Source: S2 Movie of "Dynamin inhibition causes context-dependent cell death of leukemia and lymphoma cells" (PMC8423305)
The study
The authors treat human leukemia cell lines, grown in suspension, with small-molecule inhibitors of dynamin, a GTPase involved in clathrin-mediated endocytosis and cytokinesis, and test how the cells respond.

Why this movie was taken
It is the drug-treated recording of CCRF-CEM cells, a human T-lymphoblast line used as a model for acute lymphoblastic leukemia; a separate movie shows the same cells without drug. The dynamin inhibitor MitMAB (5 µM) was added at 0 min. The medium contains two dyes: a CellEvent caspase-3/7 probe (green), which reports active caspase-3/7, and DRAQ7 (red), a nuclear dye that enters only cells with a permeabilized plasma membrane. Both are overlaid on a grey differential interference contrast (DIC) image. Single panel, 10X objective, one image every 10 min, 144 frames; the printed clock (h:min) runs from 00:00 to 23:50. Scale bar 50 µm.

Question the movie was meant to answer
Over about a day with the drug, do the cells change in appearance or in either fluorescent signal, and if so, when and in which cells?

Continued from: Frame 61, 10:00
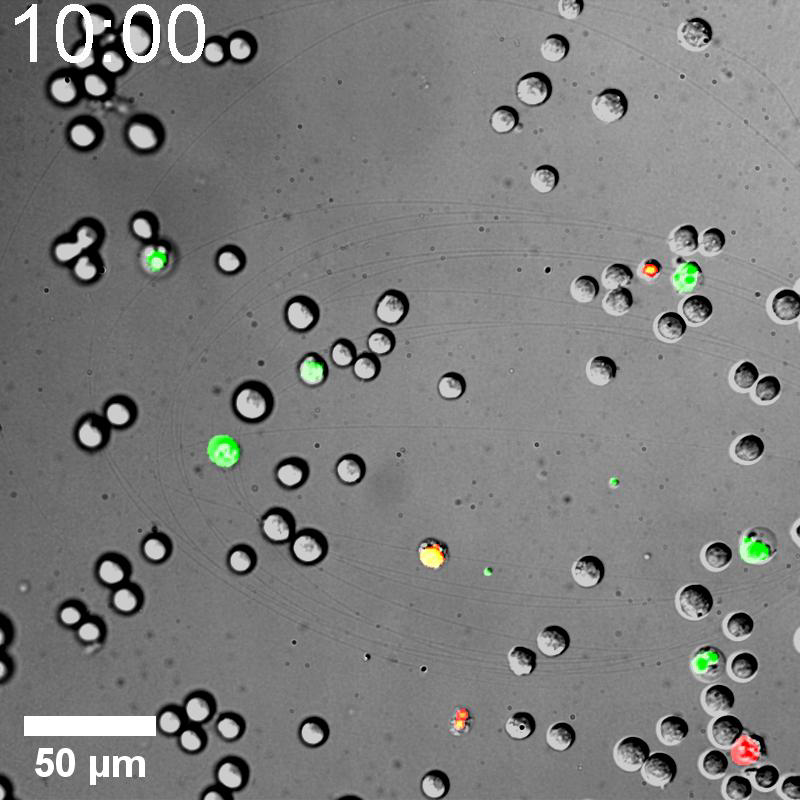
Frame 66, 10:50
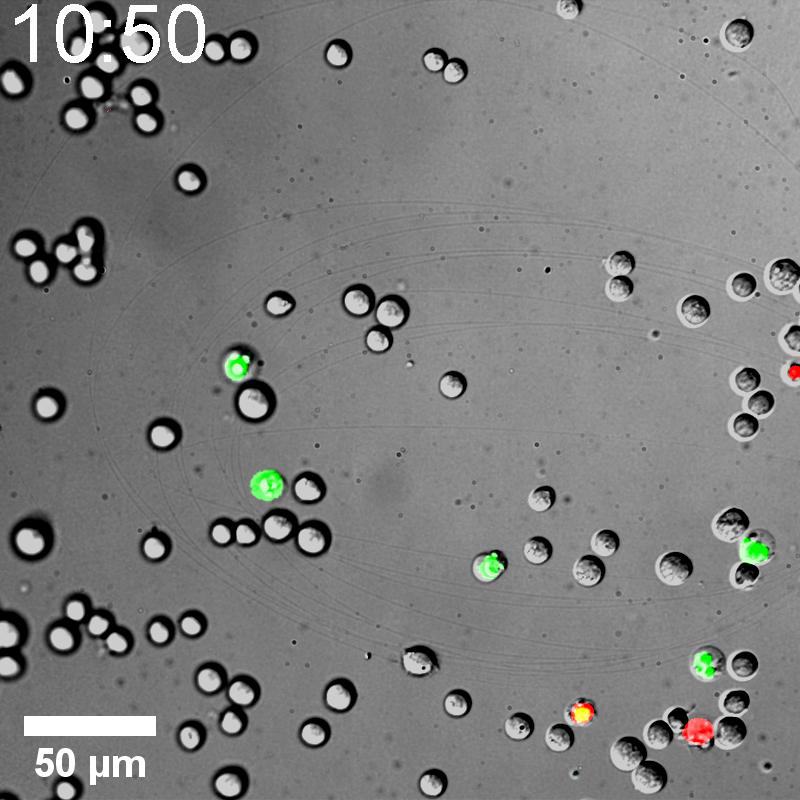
The recently committed lymphoblasts move deeper into apoptosis with their membranes still closed. In the compact cell whose signal began around 09:20, CellEvent label changes from a broad glow to a bright cap by 10:20–10:30, then to lumpy bodies by 10:50, while the outline turns uneven. Its chromatin is probably condensing and breaking up about an hour after caspase-3/7 became detectable. It excludes DRAQ7, as do the ballooned cell labelled at 09:10 and both older ballooned cells, the dated one about eight hours after onset.

All three double-labelled corpses lose CellEvent relative to DRAQ7 as they drift toward the edges, while a sealed apoptotic cell close to one of them stays bright. Loss of the probe after membrane failure would explain this, but the larger corpses gained CellEvent on the way to mid-field and lose it on the way out, so position-dependent detection of a weak signal remains as likely.

One unlabelled lymphoblast, apparently the same cell drifting, trails a vesiculated tail at 10:20, rounds up, and is pointed by 10:50. Motility or a drug-stressed cortex could explain this. I see no clear new caspase onset, and most cells remain unlabelled.

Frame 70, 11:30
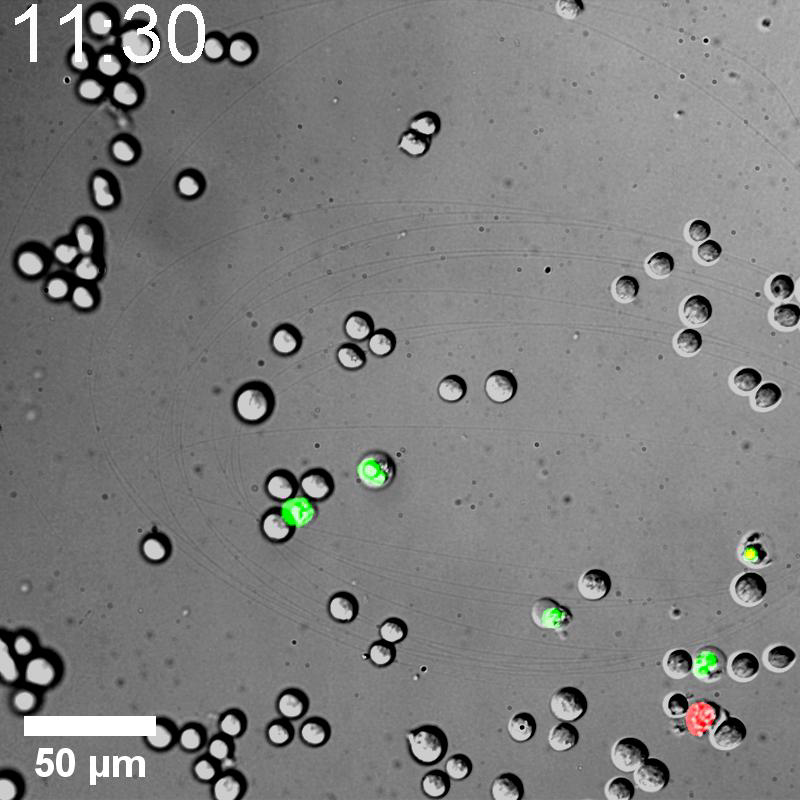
One apoptotic lymphoblast finally loses membrane integrity in view, completing the sequence from caspase activity to leakage. It is the ballooned cell that drifted in already labelled at 02:40, so its sealed phase lasted at least eight and a half hours; its onset was not seen. CellEvent fills a broad clump until 11:10, shrinks by about a third at 11:20 with no DRAQ7 yet visible, and by 11:30 is a small spot overlapped by DRAQ7 in dark, disordered contents. Without phagocytes to clear it, an apoptotic cell in culture typically ends in such secondary necrosis.

The cell is nearly stationary, so this loss is not a field-position effect. The CellEvent drop slightly ahead of visible DRAQ7 suggests that the probe or labelled DNA starts to disperse as the membrane begins to fail; displacement or quenching may add to it.

The cell dated to about three hours, now settled nearby, still excludes DRAQ7. The compact cell labelled since 09:20 swells a clear balloon beside its chromatin by about 11:10 and comes to rest, still sealed. A lumpy caspase-positive cell touches three unlabelled neighbours. I see no clear new caspase onset; most lymphoblasts remain unlabelled.

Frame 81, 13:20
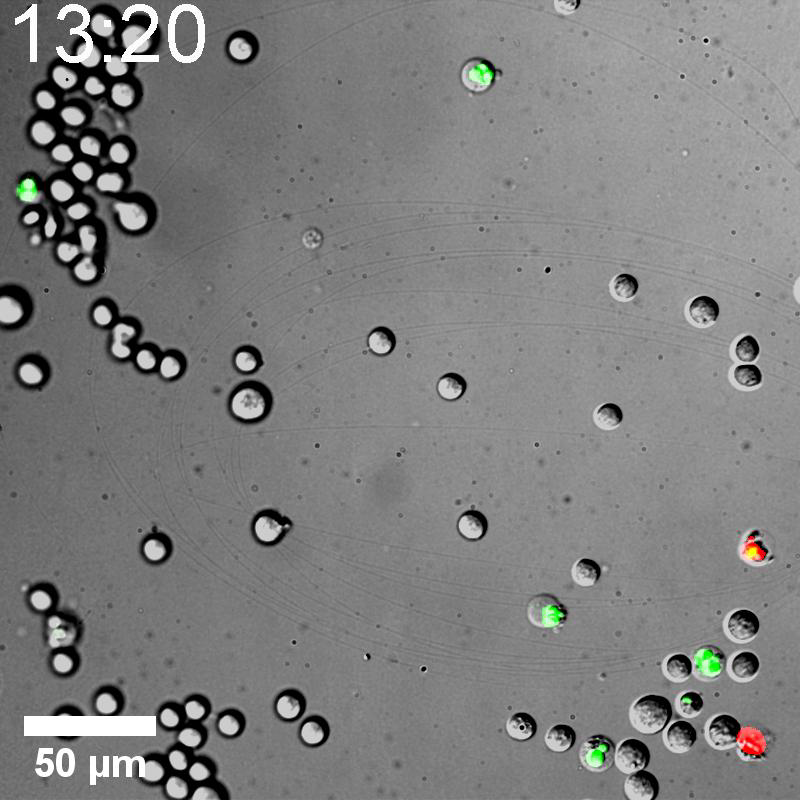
Lymphoblasts are dying one by one, and two more onsets occur in view. A small cell in the lower-right group, its interior already disrupted, gains a CellEvent spot at 13:10. A vesiculated cell at the lower left, lobed and unlabelled since about 12:30, shows a faint spot at 13:20. In both, visible disorganization comes before detectable caspase-3/7 signal, so activity may have begun below detection. Two other caspase-positive cells drift in already labelled: one from the top at 11:40, which settles, and one at the left edge by 13:10, which reaches the upper-left cluster.

In the stationary corpse that leaked at 11:30, the DRAQ7 area grows about fourfold as the dye reaches more DNA. CellEvent halves by 12:00 but then holds or slightly recovers, so loss is incomplete. The cell dated to about three hours still excludes DRAQ7 over ten hours later; the sealed phase clearly varies between cells.

The lumpy apoptotic cell separates from its neighbours and drifts out. Several unlabelled cells are unusually large; one, apparently the same, is pointed at 12:20, rounder by 13:00 and teardrop-shaped at 13:20, suggesting reversible cortical contraction. The growing cluster reflects cells drifting in and sticking. Most cells remain unlabelled.

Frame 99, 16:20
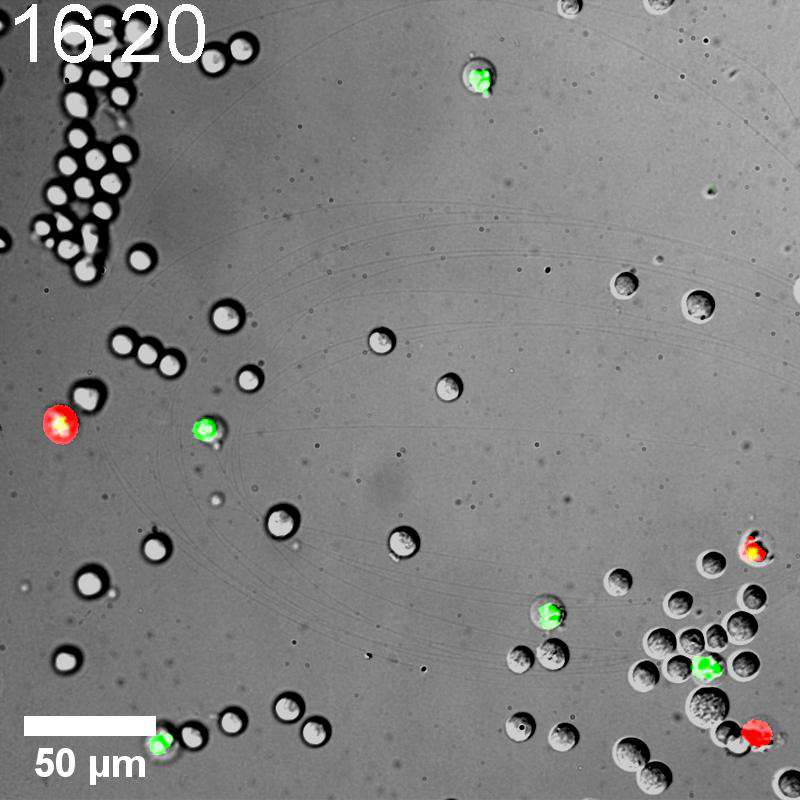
Apoptosis is advancing cell by cell, and caspase-3/7 activity still leads membrane failure by a long margin. The clearest progression is in the disrupted lower-left cell, only faintly CellEvent-labelled at 13:20: it drifts a short way, sticks by about 14:10, and carries a bright clump by 16:20 without DRAQ7. Beside the upper-left cluster, a vesicle-filled, ballooned cell first seen unlabelled at 15:20 shows a CellEvent spot at 15:30 and a bright clump within half an hour, probably another onset, although weak signal is poorly detected near that edge. The small lymphoblast that became positive at 13:10 keeps a spot until about 15:10, then drifts away. The old ballooned cell also excludes DRAQ7, now over thirteen hours after its first signal.

The leaked corpse still holds residual CellEvent almost five hours after DRAQ7 entry, so probe loss or quenching is incomplete. Another double-labelled corpse drifts through, and a large cell filled with DRAQ7 around a small CellEvent spot arrives at 16:10; its near-full size suggests late swelling, but its onset was not seen.

One unlabelled cell stays elongated from 14:50 to 15:20, so some can still polarize. Several very large, granular unlabelled cells fit failed cytokinesis, though no division was seen. Most cells remain unlabelled.

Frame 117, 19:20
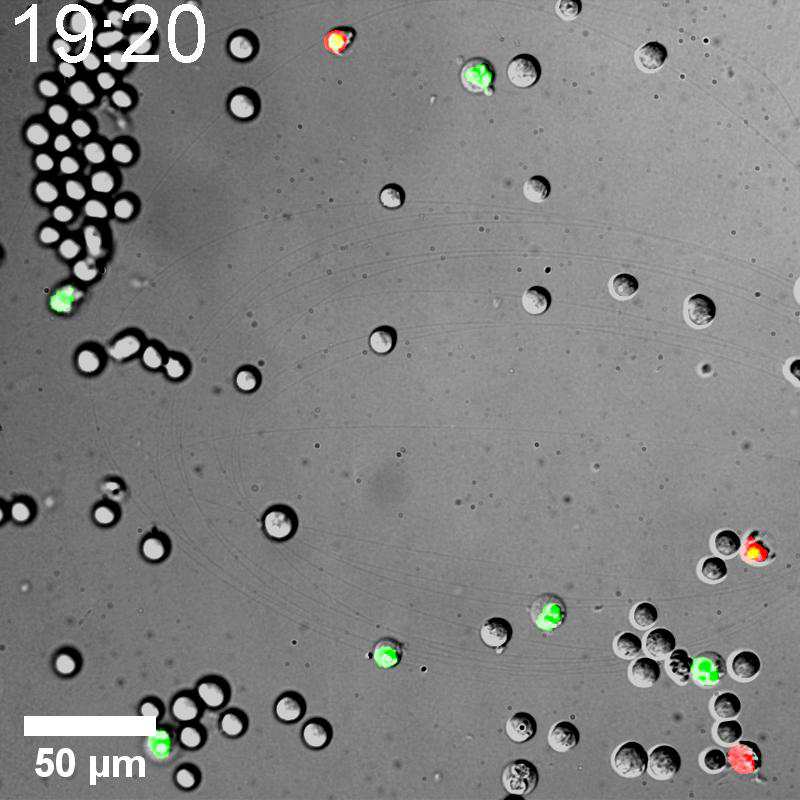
A new apoptosis is probably declaring itself inside the upper-left cluster. A disrupted cell at its lower edge shows faint CellEvent signal from about 17:10 while staying in place and brightens over the next 90 minutes. At 19:20 a strongly labelled, lumpy cell hangs from the cluster's tip without DRAQ7, probably the same cell after sliding along its neighbours. Those neighbours remain unlabelled, so death is not spreading by contact.

Cells already committed change little: the compact caspase-positive cell drifts, sticks and stays sealed, and the old ballooned one excludes DRAQ7 over sixteen hours after its first signal. The corpse that leaked at 11:30 still holds CellEvent. In the large DRAQ7-filled cell CellEvent is steady while it rests, until about 18:10; the labelled area grows only once the cell drifts toward mid-field, so detection rather than new caspase activity probably explains the change. It has left by 19:20.

A large unlabelled lymphoblast now looks heavily vesiculated, and another is elongated in a chain; drug-stressed membrane, early apoptosis or motility remain possible. Most cells still carry neither dye.

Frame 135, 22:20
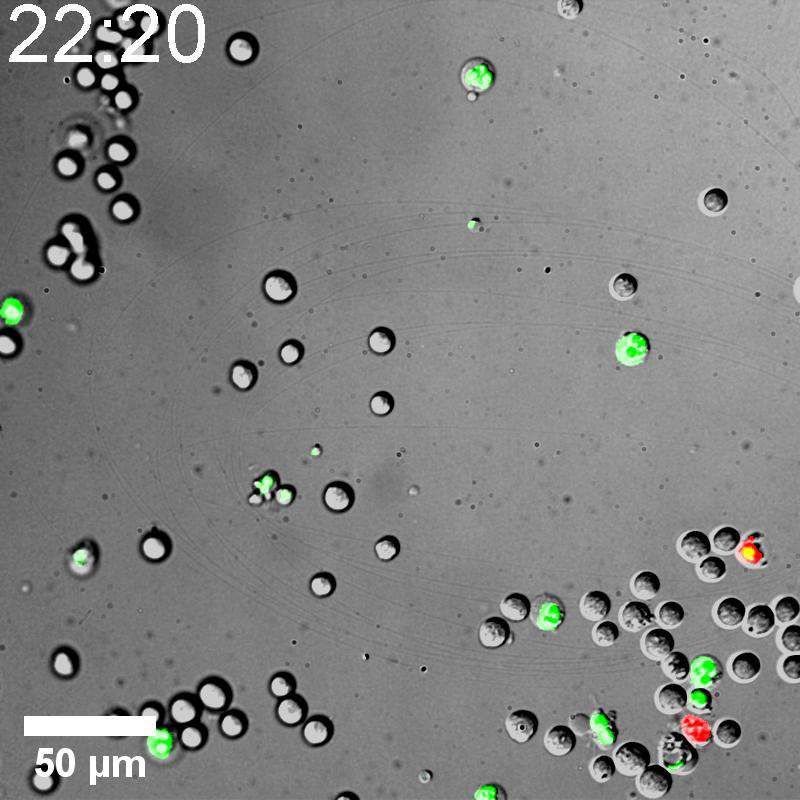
Apoptosis is becoming more common, with roughly twice as many CellEvent-positive cells or fragments at 22:20 as at 19:20, though drift supplies some and unlabelled cells remain the majority. The lumpy cell at the cluster's tip is free by 19:30 and drifts off beside unlabelled neighbours, still excluding DRAQ7.

A small lymphoblast touching the DRAQ7-filled corpse shows CellEvent by 20:20, probably a new onset; other neighbours stay negative, so contact alone is a weak explanation. A cell in the chain beside the lumpy cell becomes notched around 19:30–20:00, divides into a string of small lobes by 20:20, and gains faint CellEvent only by about 21:30. A large lobed cell of 21:30, apparently the same one, is packed with vesicles by 21:50 and shows a CellEvent crescent by 22:10. In these last two, surface breakup or vesiculation precedes detectable caspase-3/7 signal by about half an hour to an hour, so the probe may report late or the cortex may fail first. Small labelled bodies drifting elsewhere are probably apoptotic fragments.

The old ballooned cell stays sealed over nineteen hours after its first signal. The upper-left cluster thins as cells drift away, not through visible death.

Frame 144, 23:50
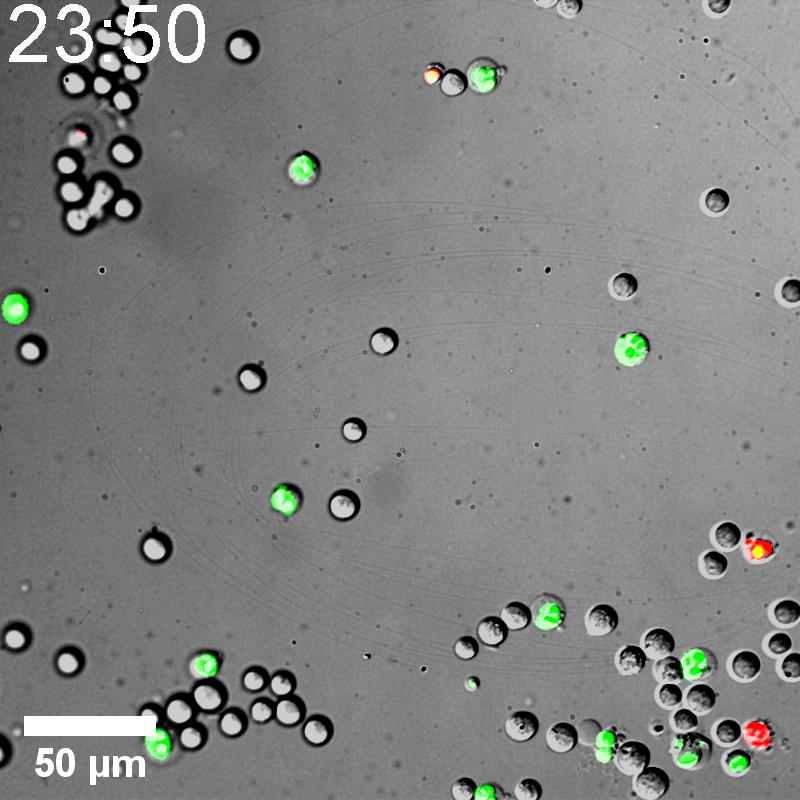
Lymphoblasts end the day dying asynchronously, mostly with caspase-3/7 activity ahead of membrane failure. The large vesiculated cell now carries broader CellEvent patches without DRAQ7, supporting apoptosis. A faintly labelled cell, apparently the same one, drifts from the left, sticks to the lower-left cluster by 22:40–22:50 and brightens by 23:20. A ballooned caspase-positive cell appears beside the upper-left cluster at 22:40 and drifts off sealed.

The broken-up labelled cell sheds a small labelled body around 23:10 and is down to two rounded bodies by 23:40. At 23:50 a single round labelled cell sits there; lobes that were still connected may have merged or swollen, or another cell may have moved in.

A pale, swollen cell in the upper-left cluster shows faint DRAQ7 from about 23:10 without visible CellEvent. Membrane failure without prior caspase-3/7 activity is possible, but weak CellEvent is poorly detected in that part of the field.

The old ballooned cell remains sealed almost twenty-one hours after its first signal. Most cells are still unlabelled, and I saw no clear division. This recording alone cannot assign these scattered deaths to MitMAB.

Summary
CCRF-CEM lymphoblasts first lose their crawling shape, and later a minority carry out apoptosis from within: caspase-3/7 becomes active, chromatin condenses and fragments, and much later the membrane may leak and admit DRAQ7. Elongated cells fall from roughly 40% of isolated unlabelled cells at 00:00 to about 15% within 40 min, 10% by 02:00 and 6–9% for the rest of the day; a few still become lobed or tapered briefly.

Caspase-3/7 signal appears in single cells from 02:50, then around 09:10–09:20, 13:10–13:20, 15:30 and 17:10, and more often after 20:00. In several of these cells, including probably the first, blebbing or vesiculation precedes detectable signal. One ballooned cell, already labelled at 02:40, leaks at 11:30; the cell dated to 02:50 is still sealed at 23:50. At the end roughly fourteen cells or fragments are caspase-positive with little or no DRAQ7, against two at 05:30. Most cells remain unlabelled, and no division was clearly seen.

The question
Yes, both appearance and signals change. Nearly all cells round up within the first one to two hours, long before most caspase signal. Caspase-3/7 activity then rises asynchronously in a minority: compare 05:30, 09:30, 13:20 and 23:50, with most of the late increase after 20:00. DRAQ7 stays rare; its clearest new entry is at 11:30, in a cell already caspase-positive.

The untreated movie supports a drug effect. Its cells stay polarized, with about 30–55% elongated in nearly every two-hour window, and from 05:20 its lasting caspase signal is the same five stationary bodies, only one of them full-sized. The rounding is the stronger comparison: many untreated cells leave the field, and drift prevents a true death rate in either movie. CellEvent is also detected less well near the upper-left edge, so weak signals in drifting cells are unreliable. Nothing here shows that dynamin is the target.

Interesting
1. Sealed apoptosis lasts from at least eight and a half to almost twenty-one hours, and an untreated full-sized cell stays caspase-positive and sealed for over eighteen, so the delay is not drug-specific. Membrane failure may need a separate step; NINJ1 is known to drive rupture after apoptosis (PMC9754625). I am confident of the delay. NINJ1 knockout in immobilized cells would test it.

2. Rounding comes within an hour and persists in cells that stay unlabelled for a day, so loss of cortical polarity is not simply early death. Impaired membrane traffic, or the amphiphile acting on the membrane itself, could cause it. I am confident of the pattern, not the cause. An F-actin reporter, drug washout and dynamin-2 knockdown would help.

3. In HeLa cells, MitMAB-type inhibitors kill only after failed cytokinesis, which leaves enlarged, multinucleate cells (PMC3142233). Here one cell dies by 02:50, no division is seen, and cells wider than 17.5 µm do not accumulate: 4–9% before 16:00 and about 1% afterward, although enlarged cells could also drift out or die. Some deaths may therefore follow another route. This is tentative; a live DNA stain with a cell-cycle reporter would distinguish them.

